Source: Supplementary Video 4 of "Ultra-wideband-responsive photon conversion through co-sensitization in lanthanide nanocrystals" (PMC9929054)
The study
The authors make layered nanocrystals containing several lanthanide ions (holmium, neodymium, ytterbium, erbium), study which wavelengths excite their fluorescence, and test them as imaging probes in mice and as security inks.

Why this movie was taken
It is one of three whole-body angiography recordings made with different light sources (808-nm laser, white LED, 980-nm laser). This one uses the 980-nm laser at 0.12 W per square cm. The subject is a female Balb/c mouse (8-week-old animals were purchased) under isoflurane, with hair removed from abdomen and legs. It received an intravenous injection of polymer-coated erbium nanocrystals (Er-PP, about 50 mg per kg). An InGaAs near-infrared camera behind a 1500-nm long-pass filter recorded from injection onwards. Cyan is a display colour for the probe's near-infrared emission (near 1527 nm); brighter means more detected signal. Single panel. The printed clock, read as minutes:seconds, runs from 00:20 to 05:58; its zero point is not stated. Frame interval and scale are not given.

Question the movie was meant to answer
Where and when does probe fluorescence appear in the body after injection, and what structures can be made out under 980-nm excitation?

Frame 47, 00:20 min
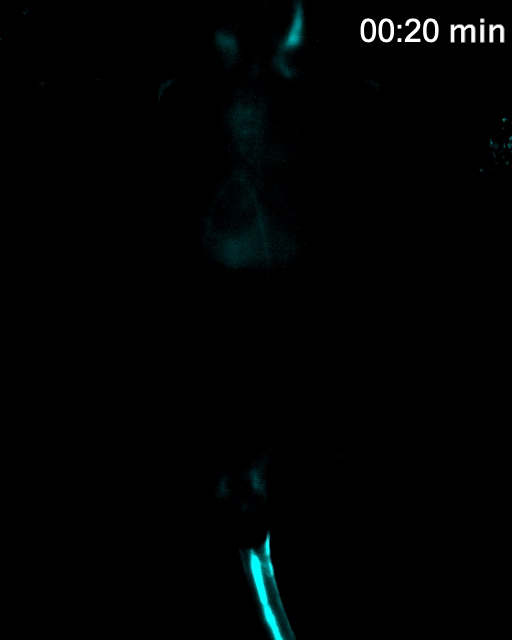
The system is the mouse's closed circulation, with Er-PP nanocrystals as a blood tracer. After intravenous injection, venous blood should carry them to the right heart, through the lungs, and out from the left heart through the arteries. A mouse's blood normally makes this circuit within seconds, so vessels can be outlined early. In other nanoparticle studies, macrophages lining the sinusoids of liver and spleen then remove particles over minutes to hours. The movie asks where probe appears and which vessels can be resolved. Emission beyond 1500 nm scatters little in tissue, but water absorbs some of it and the 980-nm excitation, so deep blood is under-reported.

By 00:20 probe has spread from the tail to the neck and trunk. Two lengthwise tail vessels, joined by fine links, are already lit at clock 00:00 and brighten sharply within a second, which fits a tail-vein injection at about that moment. One patch beside the tail base follows by 00:01 and a fainter partner by about 00:16. Probe then appears beside the neck at 00:08 and over the midline chest and upper abdomen, probably liver, from 00:11, with one thin body-wall vessel by 00:17. The neck patches are absent at first, so they report arriving probe; paired beside the neck, they are probably external jugular veins, which other blood-pool imaging shows clearly (PMC8367985), or vascular neck tissue. Faint streaks mark the forelimbs. The rest of the abdomen and the hind limbs remain almost dark, so their blood holds too little probe, or lies too deep, to detect.

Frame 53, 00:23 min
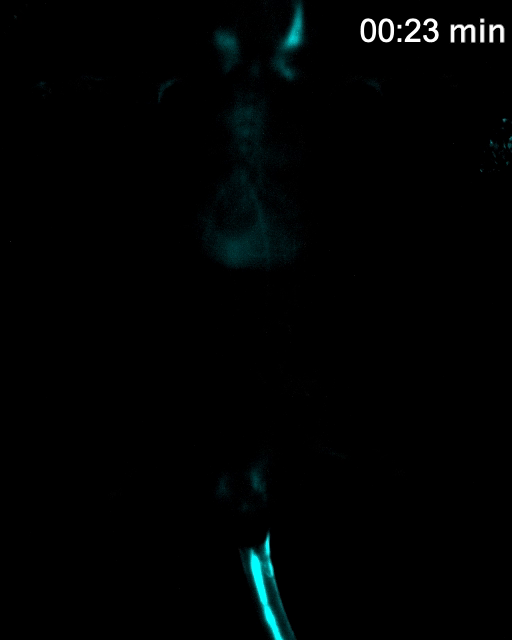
Blood carrying Er-PP is filling the small vessels of the chest wall and upper abdomen. Probe signal there rises modestly over these three seconds, while the tail stays about as bright, so its vessels still hold concentrated probe. The midline chest now resolves into bright spots separated by darker bars, a repeat that fits the segmented sternum and rib cartilages, with probe in vessels or marrow between denser tissue. The thin line is clearer, and its course down the front of the body suggests an internal thoracic or epigastric vessel.

The broad area below gains signal around a rounded dark zone. It is probably upper liver, which receives arterial and portal blood and has wide sinusoids. Probe in passing blood is the simplest explanation this early; macrophage capture cannot be separated from it yet.

A faint oblique streak at one groin strengthens slightly, near the detection limit, perhaps the first hint of hind-limb filling. Most of the abdomen remains dark.

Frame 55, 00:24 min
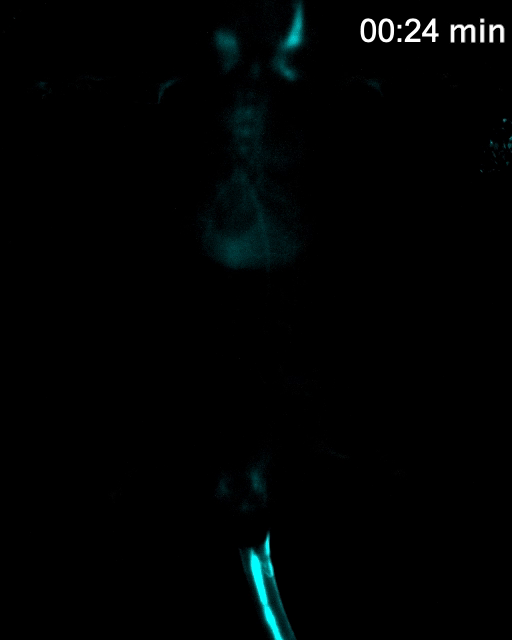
Blood carrying Er-PP keeps enriching the chest wall and probable liver, a gain measurable even over this one second. The liver area and the vessel over it each gain about 15 percent and the sternum about 10 percent, in step with a rise running through the preceding seconds, so noise or breathing alone is an unlikely cause. The tail vessels still hold by far the most concentrated visible probe and do not change, so blood in the trunk remains dilute or hidden by depth while delivery continues.

The thin vessel is now traceable from beside the sternum across the liver area to just past its lower edge. It stays sharp while the signal behind it is diffuse, which suggests that it runs in the body wall, in front of the organ. This course favours an internal thoracic vessel continuing as the superior epigastric, though artery and vein cannot be told apart, nor can flow direction. The liver signal ends abruptly at its lower border, as expected for an organ margin, while the abdomen below stays almost dark. The groin streak persists but does not clearly strengthen, so hind-limb filling remains tentative.

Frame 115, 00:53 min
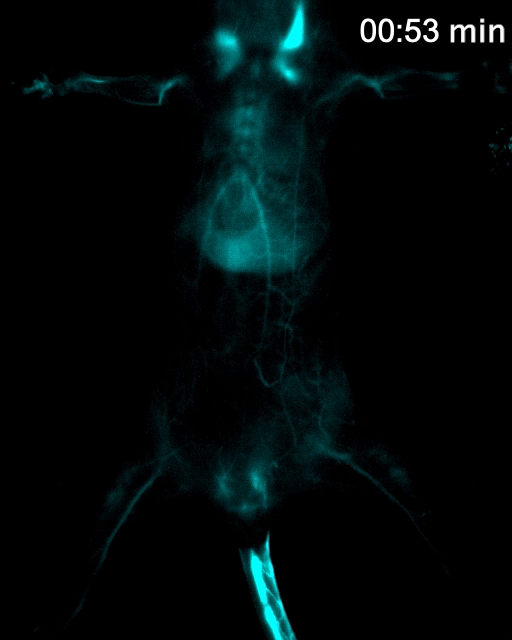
Er-PP is still being delivered and is spreading through the whole circulation over these 29 seconds. The tail signal itself grows: its bright vessels widen and more of their cross-links fill, although their cores are at the display ceiling. A source that gains while the body gains favours continuing injection over a reservoir that is simply washing out. Trunk and limbs both brighten without a passing peak, but the trunk leads: probable liver and sternum are already strong while limb signal is only beginning to climb.

Forelimb vessels fill out to the paws. The groin streak was real: it strengthens first on that side, then main vessels in both hind limbs, probably femoral-saphenous, become traceable.

The thin vessel now continues down the abdominal wall, with a fainter partner diverging from the lower sternum, supporting superior epigastric vessels. A lateral line from the armpit fits a lateral thoracic vessel, and branches link these routes toward the groin, perhaps also supplying mammary fat and skin.

The probable liver brightens too, roughly threefold, alongside the vessels, so blood content still explains it without uptake. The patches beside the neck rise in the same way, as expected of large or densely vascular blood pools.

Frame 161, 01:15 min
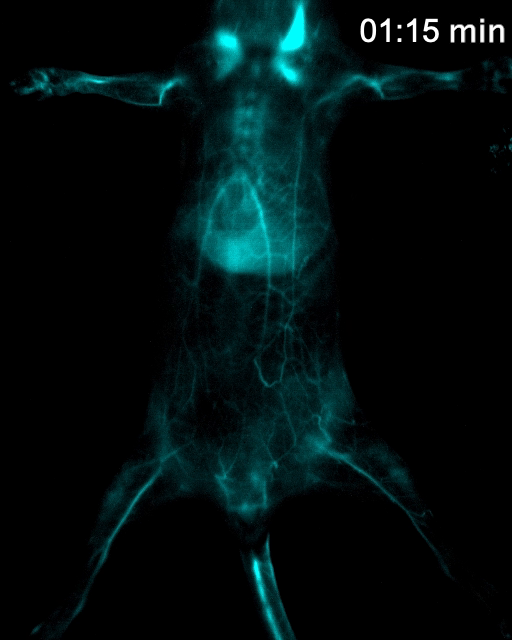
The tail vessels are emptying their concentrated Er-PP into the general circulation. Tail signal falls steadily, by more than half in 22 seconds, and its streaks narrow, while the limbs and trunk keep brightening. This opposite trend favours the end of injection with washout of the tail over delivery at a constant rate. The patches at the tail base part ways: the stronger one dims by about a fifth with the tail, so it probably belonged to its venous drainage, while the region around its partner gains and resolves into fine vessels.

Probe-laden blood now outlines the superficial network on both sides. The fainter epigastric partner and a flank vessel become traceable on the side that lagged, branches appear around the pubic region, and the hind-limb vessels extend toward the feet. Earlier left-right differences were thus at least partly signal strength rather than missing vessels.

A diffuse glow now reveals the body outline, probably from unresolved capillaries in skin and muscle; leakage is possible but less likely this early. The probable liver still brightens alongside the vessels, so uptake remains unproven.

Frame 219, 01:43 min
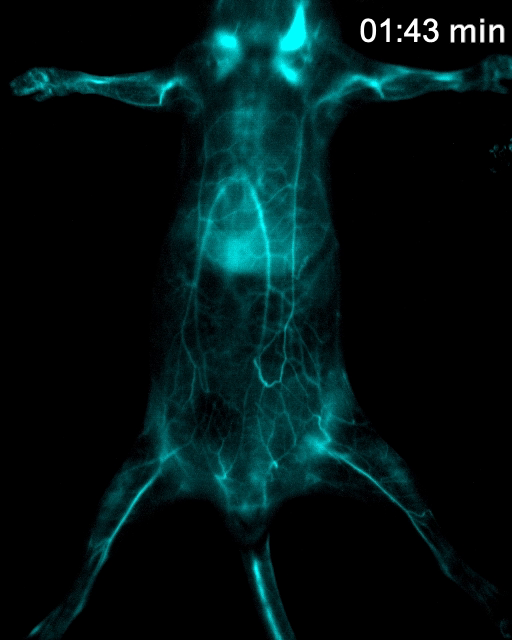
The skin and body-wall circulation keeps filling with Er-PP while the probable liver levels off. Over these 28 seconds the lateral thoracic and flank vessels brighten gradually. Their branches over the chest, lower abdomen and groins become continuous, and the paws and feet emerge more fully. The liver, which had been rising with the vessels, now changes little. Probe concentration in well-perfused organs may therefore be nearing a plateau while slower skin and mammary-fat beds, and the veins draining them, catch up. Isoflurane, known to dilate skin vessels, could contribute. Nothing here shows rapid macrophage capture, though slow uptake could be masked by falling blood content.

The tail signal declines only slightly, so its reservoir is probably contributing less than before. The diffuse body glow rises with the fine vessels and partly veils the segmented sternum, consistent with filling of overlying microvessels. A dark patch in the lower abdomen persists behind fine vessels, so little signal reaches the camera from deeper tissue there, perhaps bowel or bladder.

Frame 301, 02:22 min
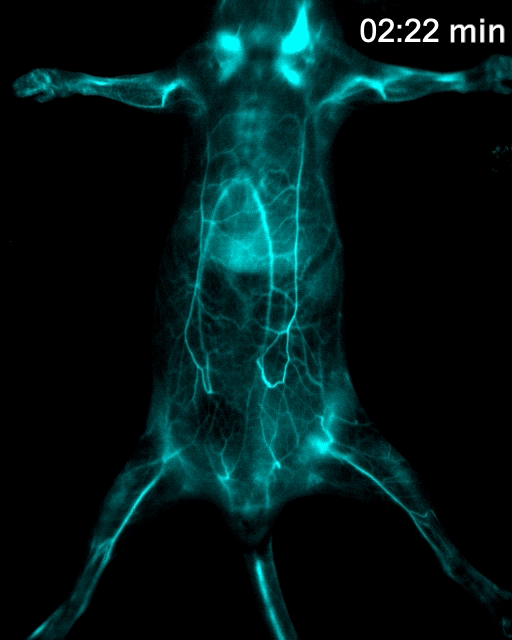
The skin and body-wall vessels go on accumulating Er-PP faster than the limbs, while the probable liver no longer gains, so superficial filling lags behind the rest. Over these 39 seconds, the lateral thoracic vessels brighten gradually from armpit to flank on both sides, nearly doubling along the slower flank. The hairpin-shaped loops in the lower abdominal wall strengthen with them, by more than half, as do cross-links to the epigastric vessels. The main hind-limb vessels and forelimbs gain only about 10 to 30 percent. Late, gradual gain in routes leading to the armpit fits superficial veins, probably thoracoepigastric, collecting from slowly perfused skin and mammary fat. Arteries that slowly dilate under isoflurane could look similar, and flow direction is not visible. The loops' similar level on both sides might reflect vessels around a nipple, but that is a guess.

The probable liver stays level or dims slightly, which breathing or organ position could explain. Its failure to gain while vessels brighten again argues against rapid uptake, though not slow capture. Finer branches now cross more of the mid-abdomen, while the lower dark patch persists behind them.

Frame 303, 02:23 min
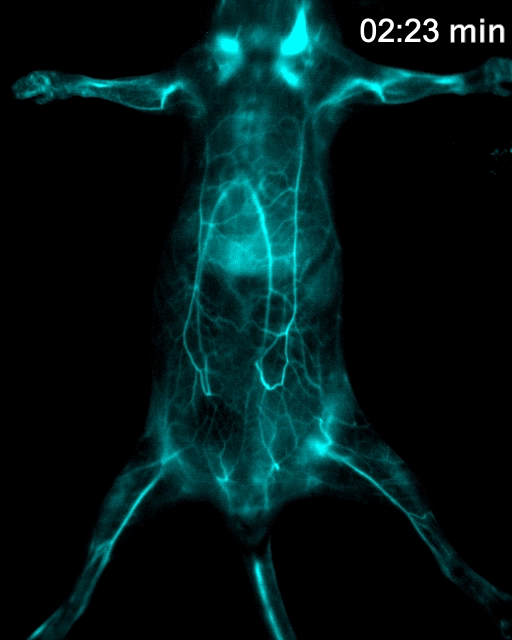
Er-PP distribution in the mouse's blood stays essentially unchanged over this second. Trunk, forelimbs and pelvis all shift slightly in the view, and so do fixed bright spots outside the animal beside one forepaw, so the camera or support moved. The shift is therefore not a breath, which would move the liver and body wall relative to the limbs and leave the surroundings still.

No vessel clearly gains or loses probe beyond the brief blurring this movement causes. Blood turns over within seconds, so this steadiness suggests concentrations are now changing slowly. Liver and superficial vessels move together with everything else, so the shift says nothing about their depths or about breathing, and the liver's signal is the same in both frames.

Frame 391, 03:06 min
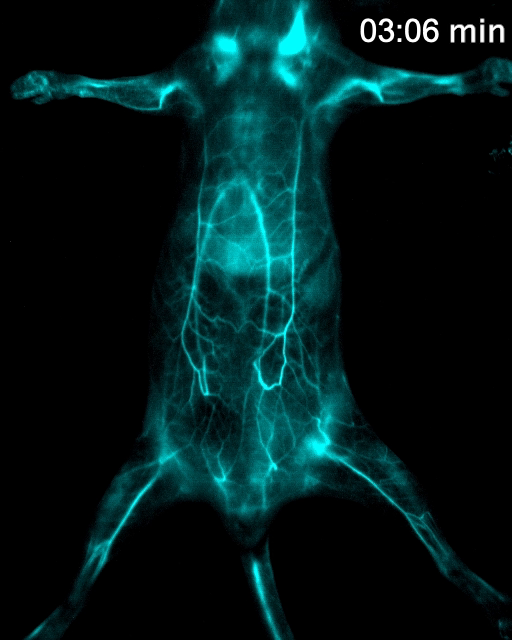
The superficial body-wall circulation is still loading with Er-PP, while the probable liver and main limb beds change much less over these 43 seconds. The slower flank's lateral thoracic vessel gains about 30 percent, the abdominal-wall loops about 20 to 30 percent and the mid-abdominal branches about 25 percent; groin vessels gain about 10 to 15 percent and forelimbs under 10. Small links between the larger vessels across the mid-abdomen and toward the groins become easier to trace. This fits slow filling of skin, mammary-fat and body-wall beds and the veins draining them, though vessels dilating under isoflurane could look similar.

The branches stay crisp, so most detectable probe probably remains inside vessels; the soft glow rises along with the branches, as unresolved capillaries would, and gives no clear sign of leakage. The probable liver is level, again giving no evidence of rapid macrophage capture; falling blood signal could still hide slow uptake. In the tail, the segment near the base holds its retained probe while the furthest visible part dims by about a fifth. The lower abdominal dark patch persists behind its fine vessels.

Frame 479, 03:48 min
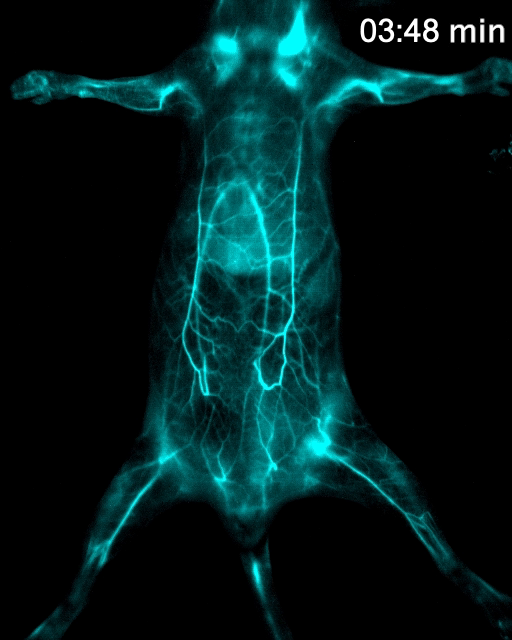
The tail vessels lose probe from their distal part while the slow superficial routes keep gaining. Over these 42 seconds the lengthwise tail streak shortens and narrows. Its distal visible part falls by about two thirds to a thin line, and a brighter segment persists near the tail base. Blood from further down could be flushing retained probe toward the body, but that blood should itself carry circulating probe; because the distal tail becomes much dimmer than limb vessels, narrowed tail vessels holding less blood probably contribute. The rodent tail is a thermoregulatory organ whose blood flow is strongly adjusted (PMC9198786).

On the slower side the lateral thoracic flank vessel gains about another third and its abdominal-wall loop about a fifth, and both groins brighten by about 10 to 15 percent, while forelimb and main hind-limb vessels hold nearly steady. The other loop is close to the display ceiling, so further gain there would be hidden. A slow-filling venous network still explains this better than new delivery from the tail, which would raise all vessels together. Fine branches remain sharp, which again argues against substantial leakage. The probable liver shows no sustained gain, so uptake there remains unproven.

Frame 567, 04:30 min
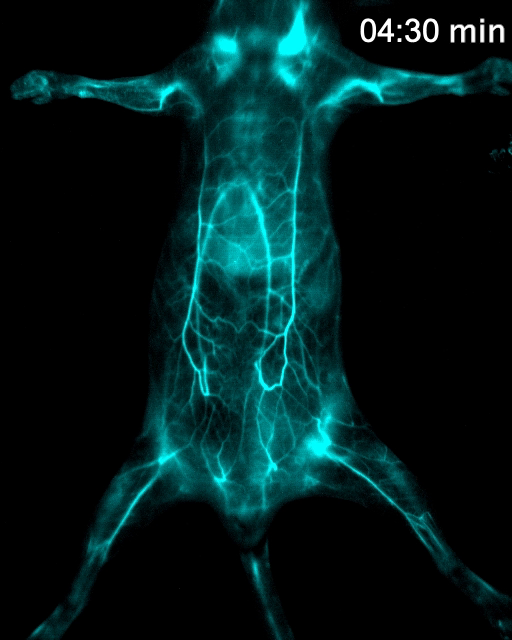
The tail base is now losing the brighter segment of retained Er-PP that it held at the last note, while circulating blood elsewhere comes close to evenly mixed. The segment fades by about a quarter to two fifths over these 42 seconds, leaving a weaker streak. This supports continued washout toward the body, although reduced tail blood flow or vein narrowing remains possible. The lateral thoracic routes gain only slightly more, and one hind limb's main vessel dims by about a tenth.

Just below the liver, a short, soft-edged streak appears abruptly, within about a second near 04:24, between the epigastric and lateral thoracic vessels on one side, then persists with small fluctuations. Its sudden onset and blurred look beside the crisp body-wall vessels favour a deeper source, perhaps a bowel or mesenteric vessel moved closer to the wall by gut movement; local filling of a small link vessel is less likely to be so abrupt.

A diffuse patch in the adjacent flank, just below the ribs, gains about a quarter, more than the chest wall does. Spleen, stomach or bowel moving toward the wall, or early probe capture by spleen, could each produce this.

The loops and fine branches stay sharp, and the probable liver is essentially level, so blood clearance, leakage and liver uptake all remain undetected.

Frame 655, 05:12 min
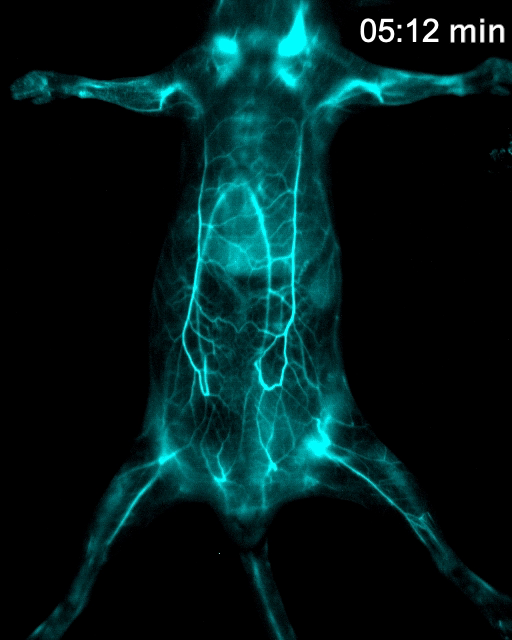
The trunk circulation is close to a steady state, with Er-PP staying in the blood, while the tail begins to exchange its remaining excess for circulating probe. The tail-base streak fades by a further quarter to nearly the level of the surrounding tail, as expected at the end of washout. The more distal tail, by contrast, brightens by about half from its low level. Probe-carrying blood returning to tail vessels that had narrowed or been flushed would explain this, though a drift in lighting could add to it. Trunk vessels and forelimbs hold steady overall, while the main vessel in one hind limb dims by about a tenth, so regional blood content is still shifting.

Just below the liver, soft-edged signal between the body-wall vessels shifts slightly, and a short beaded line near one flank becomes a little clearer, while the crisp superficial network holds its pattern. Small movements of gut and its vessels beneath a stable body wall would explain this, but local filling cannot be excluded. The diffuse flank patch gains about another tenth while the chest wall beside it does not.

The probable liver remains level, so substantial uptake there is still undetected. The fine branches stay sharp, again giving no sign of leakage.

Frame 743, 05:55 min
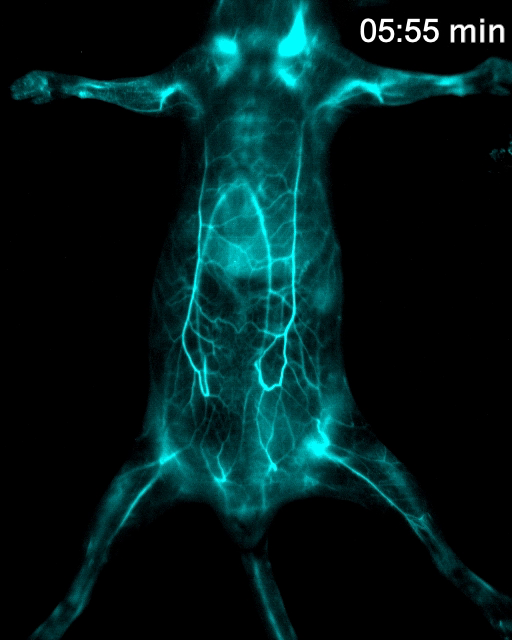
The trunk circulation remains in a near-steady state, with Er-PP still confined mostly to blood. Over these 43 seconds, the epigastric routes, abdominal-wall loops and fine branches keep almost the same signal and sharpness. The distal tail brightens by roughly 40 to 50 percent while the old streak at its base fades slightly, so circulating probe is probably refilling tail vessels after washout. The main hind-limb vessels dim by about a tenth. Shifts in regional blood flow could explain these opposite changes, but uneven drift in lighting cannot be excluded.

The diffuse patch in one flank, just below the ribs, gains about a fifth and becomes more compact, while the chest wall does not brighten. Its position fits spleen, stomach or bowel. An organ settling against the body wall would brighten and change outline in this way; capture of probe by spleen macrophages is the other possibility, and signal alone cannot separate them. The blurred patch beside the lower epigastric link fades a little, more likely through gut movement than a change in blood probe content, since the crisp vessels over it stay put.

The probable liver is level. Macrophage capture may be under way there too, but by nearly six minutes it has not visibly depleted the trunk's blood signal or brightened the liver, which is why the vessels remain readable.

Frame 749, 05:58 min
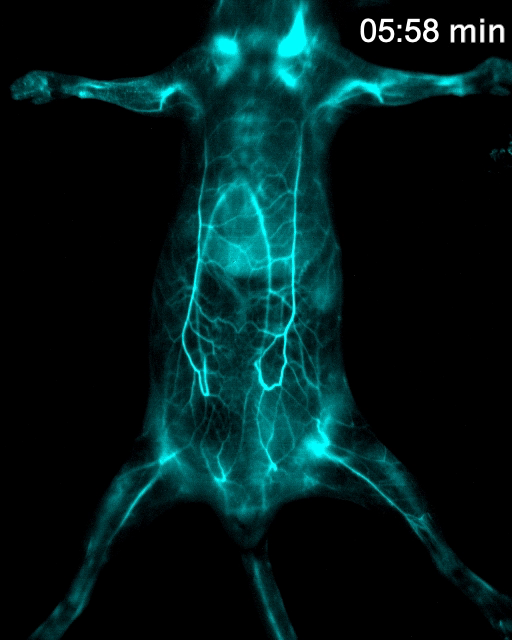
The mouse's circulation holds its near-steady state to the end of the recording, with no detectable change over these three seconds. Blood passes through the body in about this time or a little longer, so steady signal in the limb, epigastric and lateral thoracic vessels is what continuing flow of evenly mixed Er-PP would give. Flow itself remains invisible, because a filled vessel would look the same with its blood standing still. The probable liver, the diffuse flank patch and the tail are also unchanged, and no breath or gut movement stands out from frame-to-frame variation.

Three seconds is too short to test slow uptake. Across the whole movie, the visible story is filling of the trunk, then the limbs, then the superficial body-wall routes, with washout from the tail and a late plateau with sharp fine branches. This supports retention in blood for at least several minutes. The probable liver never showed separate accumulation; the flank patch did gain over the last minutes, but whether that is spleen uptake or organ movement remains untested.

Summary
The mouse's closed circulation carries Er-PP from a concentrated pool in the tail vessels, lit from clock 00:00 and probably near the injection site, through the heart and out to the tissues. Probe shows beside the neck at 00:08 and over the chest midline and probable liver from 00:11. Tail signal grows until about 00:53 while the body fills, which fits continuing injection; by then forelimb, main hind-limb and epigastric vessels are visible. By 01:15 the tail has lost more than half its signal as trunk and limbs gain, which fits the end of injection and washout.

By 02:23 a connected superficial network spans chest, abdomen and groins. Lateral thoracic routes and abdominal-wall loops keep gaining until about 04:00 to 04:30, later than the limbs, suggesting slow filling of skin and mammary-fat beds and their veins. Trunk vessels then hold nearly steady to 05:58. The distal tail dims sharply by 03:48 and partly refills after 04:30, and the main hind-limb vessels dim modestly late. The probable liver levels off by 01:43 and stays within a few percent. A diffuse patch in one flank, just below the ribs, gains to the end. Fine branches stay sharp, so most visible probe probably remains in blood, without obvious leakage.

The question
The movie answers this partly. It clearly shows the order of appearance: tail at 00:00, neck at 00:08, chest and probable liver from 00:11; limb and epigastric vessels by 00:53; fine superficial branches on both sides by 02:23; then slow superficial gain and a plateau. Under 980-nm excitation, limb vessels, epigastric and lateral thoracic routes, abdominal-wall loops and their links can be made out.

Delays can be counted from tail filling at 00:00, but the injection's exact start is not stated. Deep organs remain blurred, arteries and veins cannot be separated, and the liver is identified only by position. The neck patches fill with probe and are probably external jugular veins or vascular neck tissue. This recording alone cannot compare light sources.

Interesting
1. The epigastric and flank routes filled on one side, probably the animal's left, before the other, by about 10 seconds and nearly 30 seconds at half-rise. The limbs did not follow this pattern; those on the opposite side led slightly, which argues against simple one-sided lighting. Unequal perfusion from posture or limb stretching is possible. Confidence in the asymmetry is high, in its cause low. Repeating with the mouse repositioned and laser Doppler flow measurements would test it.

2. Lateral thoracic vessels kept gaining between 02:23 and 04:30, while limb vessels gained little. They may be veins draining slow skin and mammary-fat beds, or vessels dilating under isoflurane. Confidence is moderate for the delay, low for vessel type. Faster imaging of a short bolus, ultrasound Doppler and a different anaesthetic would separate these.

3. The flank patch roughly doubled in its core between 02:23 and 05:58 while the nearby chest wall gained only slightly, and a patch in the same flank also gained in the companion 808-nm recording. Early spleen capture would fit other erbium nanocrystals, which accumulate in liver and spleen over 48 hours (PMC5622117), but its changing outline also fits an organ moving against the body wall. Confidence in the gain is high, in its cause low. Later imaging and ex vivo spleen signal would decide.

4. The tail held excess probe for minutes, then its distal part fell well below limb signal and partly refilled. Slow tail-vein flow and changing tail vessel tone could explain this. Confidence in the sequence is high, in mechanism low. Tail warming, timed injection and tail histology would help.

